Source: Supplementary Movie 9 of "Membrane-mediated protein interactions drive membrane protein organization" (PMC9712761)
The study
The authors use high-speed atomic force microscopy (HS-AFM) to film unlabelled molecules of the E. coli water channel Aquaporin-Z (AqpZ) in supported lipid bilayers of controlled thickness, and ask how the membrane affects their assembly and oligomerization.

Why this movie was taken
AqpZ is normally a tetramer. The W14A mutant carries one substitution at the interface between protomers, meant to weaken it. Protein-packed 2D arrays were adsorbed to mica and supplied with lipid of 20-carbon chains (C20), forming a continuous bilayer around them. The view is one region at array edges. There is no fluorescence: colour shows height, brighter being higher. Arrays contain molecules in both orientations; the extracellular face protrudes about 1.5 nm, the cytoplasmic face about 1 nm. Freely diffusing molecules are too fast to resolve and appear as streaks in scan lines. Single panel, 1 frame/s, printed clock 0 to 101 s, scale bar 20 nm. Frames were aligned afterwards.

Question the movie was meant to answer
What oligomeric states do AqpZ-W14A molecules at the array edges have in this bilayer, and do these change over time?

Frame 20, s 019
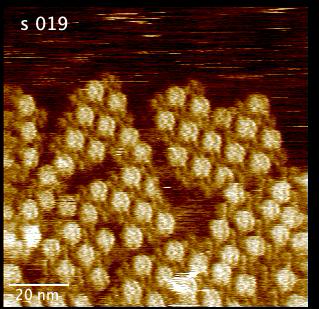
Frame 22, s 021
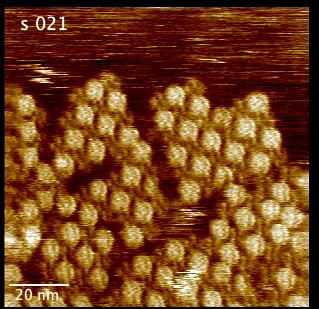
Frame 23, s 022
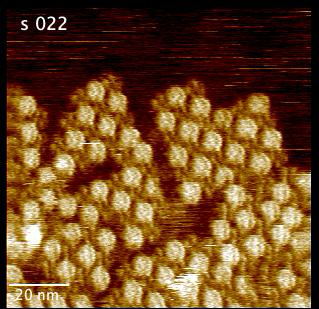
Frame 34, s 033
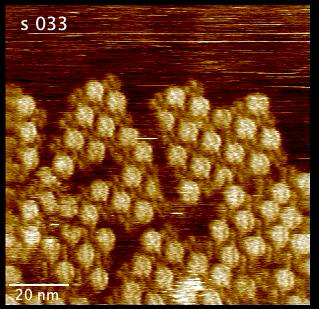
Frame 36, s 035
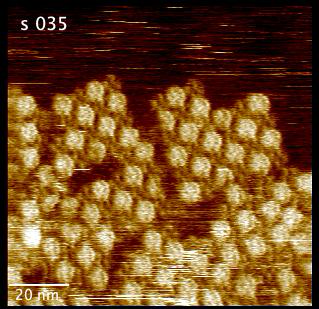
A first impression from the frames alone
A half-width molecule becomes whole at the same lattice site, relapses, then stays whole. Frames: it is full-sized at s019, narrow from s020 to s026, full-width at s027, low again by s033, and lastingly whole from s037, with no resolved empty-site interval in the notes. Inference: this is the best candidate for reversible loss and regain of protomers in the membrane, an assembly step rarely seen on single unlabelled membrane proteins. Replacement within one frame, or a tilted molecule righting itself, remains possible.

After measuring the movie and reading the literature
A water-channel tetramer halves, then becomes whole
In a lipid membrane, one mutant water-channel molecule normally made of four parts suddenly shows only half its width, stays that way for seven seconds, and returns to full width at the same spot in a single step, though a swap with another molecule between scans cannot be ruled out.

AqpZ is normally a tetramer. In 20-carbon lipid the W14A mutant is known from this paper to lose protomers at array edges. The question is whether one molecule in the lower right array really lost half of itself and became whole again.

The test that would settle this cannot be run: at one frame per second the tip is away from the molecule most of the time. The substitute came out against a strong claim. Of 41 detected cases in which a site emptied and refilled, in this movie and Movie 10, 20 lasted a single frame. Some are streaks, but one is plain by eye. A quick swap of molecules is therefore realistic, and the lack of an empty frame is not proof of regain.

The main event itself is real: one site, one event. The molecule is whole in frames 2-20, half-width in frames 21-27, and full-width again at frame 28. Its footprint goes from 279 +/- 21 to 110 +/- 11 to about 266 pixels, each large step inside one frame. All seven narrow frames lie more than seven standard deviations below its earlier values. The left edge does not move; the right half falls almost to background and returns. Neighbours in the same scan lines remain whole, so a tip fault is unlikely.

The reported relapse is something else. In frames 30-35 the molecule keeps full width while both halves sink together, recovering from frame 38. Noise between rows does not rise. The cause is unknown.

Loss and regain of about two protomers remains the best reading, at about 50%, because the same edge is held through both steps and two sub-second swaps would otherwise be needed. Replacement is about 35%. The remaining half dims by 15%, a low feature beside it leaves a trimer possible, individual lobes were not counted, and slope does not exclude tilt. Movie 10 holds one tentative repeat that shrinks again as the movie ends. Absence in 18-carbon lipid is untested.

The paper describes 4-3-2, 4-2-3 and 4-3 sequences, and Fig. 5 draws tetramer, trimer and dimer as a reversible equilibrium. No figure I opened shows a return to a whole tetramer, and the Fig. 4 crop appears to exclude this site. Searches found no such cycle elsewhere. This is one candidate example of a step the paper assumes. Faster scanning of one site would decide.

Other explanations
1. Whole-molecule replacement between passes (tetramer out, dimer in; then dimer out, tetramer in; or only one of these). About 0.35. For: 20 of 41 detected vacancies last one frame, and one is plain by eye; in four hand-picked Movie 10 cases a reduced or narrow molecule was followed by vacancy and then a refill. Against: those four vacancies last 7, 3, 5 and 4 frames; two sub-second swaps would be needed for the full sequence; the left edge does not move.

2. Tilt, sinking or a conformational change of one half. About 0.12. For: the later dimming shows that height can change at full width; the slope across the remaining half goes from +0.06 to -0.10, though the blurred edge of a dimer gives the same sign, so this does not discriminate. Against: the right half falls almost to background in one frame without the left rising.

3. Tip, feedback or alignment artefact. About 0.03. Against: neighbours in the same scan lines stay whole for all seven frames.

4. A trimer with one low protomer: a variant of the best explanation, not excluded.

The frames 30-35 dimming: row-to-row noise does not rise (0.050 to 0.051), so fast exchange is not indicated; cause unknown.

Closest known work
PMC9712761 (source, opened) is the nearest: same molecule, lipid and movie; reports protomer loss and partial regain 2 to 3, and draws the tetramer equilibrium as reversible. What is left as new is one candidate for the complete 4-2-4 sequence at one site.
PMC12412613 (opened at passages): HS-AFM of FocA and GlpF clusters; whole oligomers exchange; the passages read describe no splitting.
PMC10178869 (opened at passages): AqpZ tetramers stacking in detergent and nanodiscs; not protomer exchange.
PMC5010387 and PMC8116059 (search openings only): CLC-ec1 monomer-dimer equilibrium in bilayers, measured as populations.
PMC6412381 (opening only): oligomerization-impaired GlpF protomers, measured by activity.

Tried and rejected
Automatic half-width scans gave many false hits from drift, edge exchange and gain changes; not used as a rate. Inspecting main-movie hits gave no second clean full-half-full site. My first argument, that vacancies last 3-7 frames and so a missed one is unlikely, rested on four hand-picked sites and failed the wider search: 20 of 41 vacancies last one frame. Gap height as a test for a retained mobile half did not discriminate; nor did slope as a test for tilt. Row noise in the dim phase was negative for fast exchange.

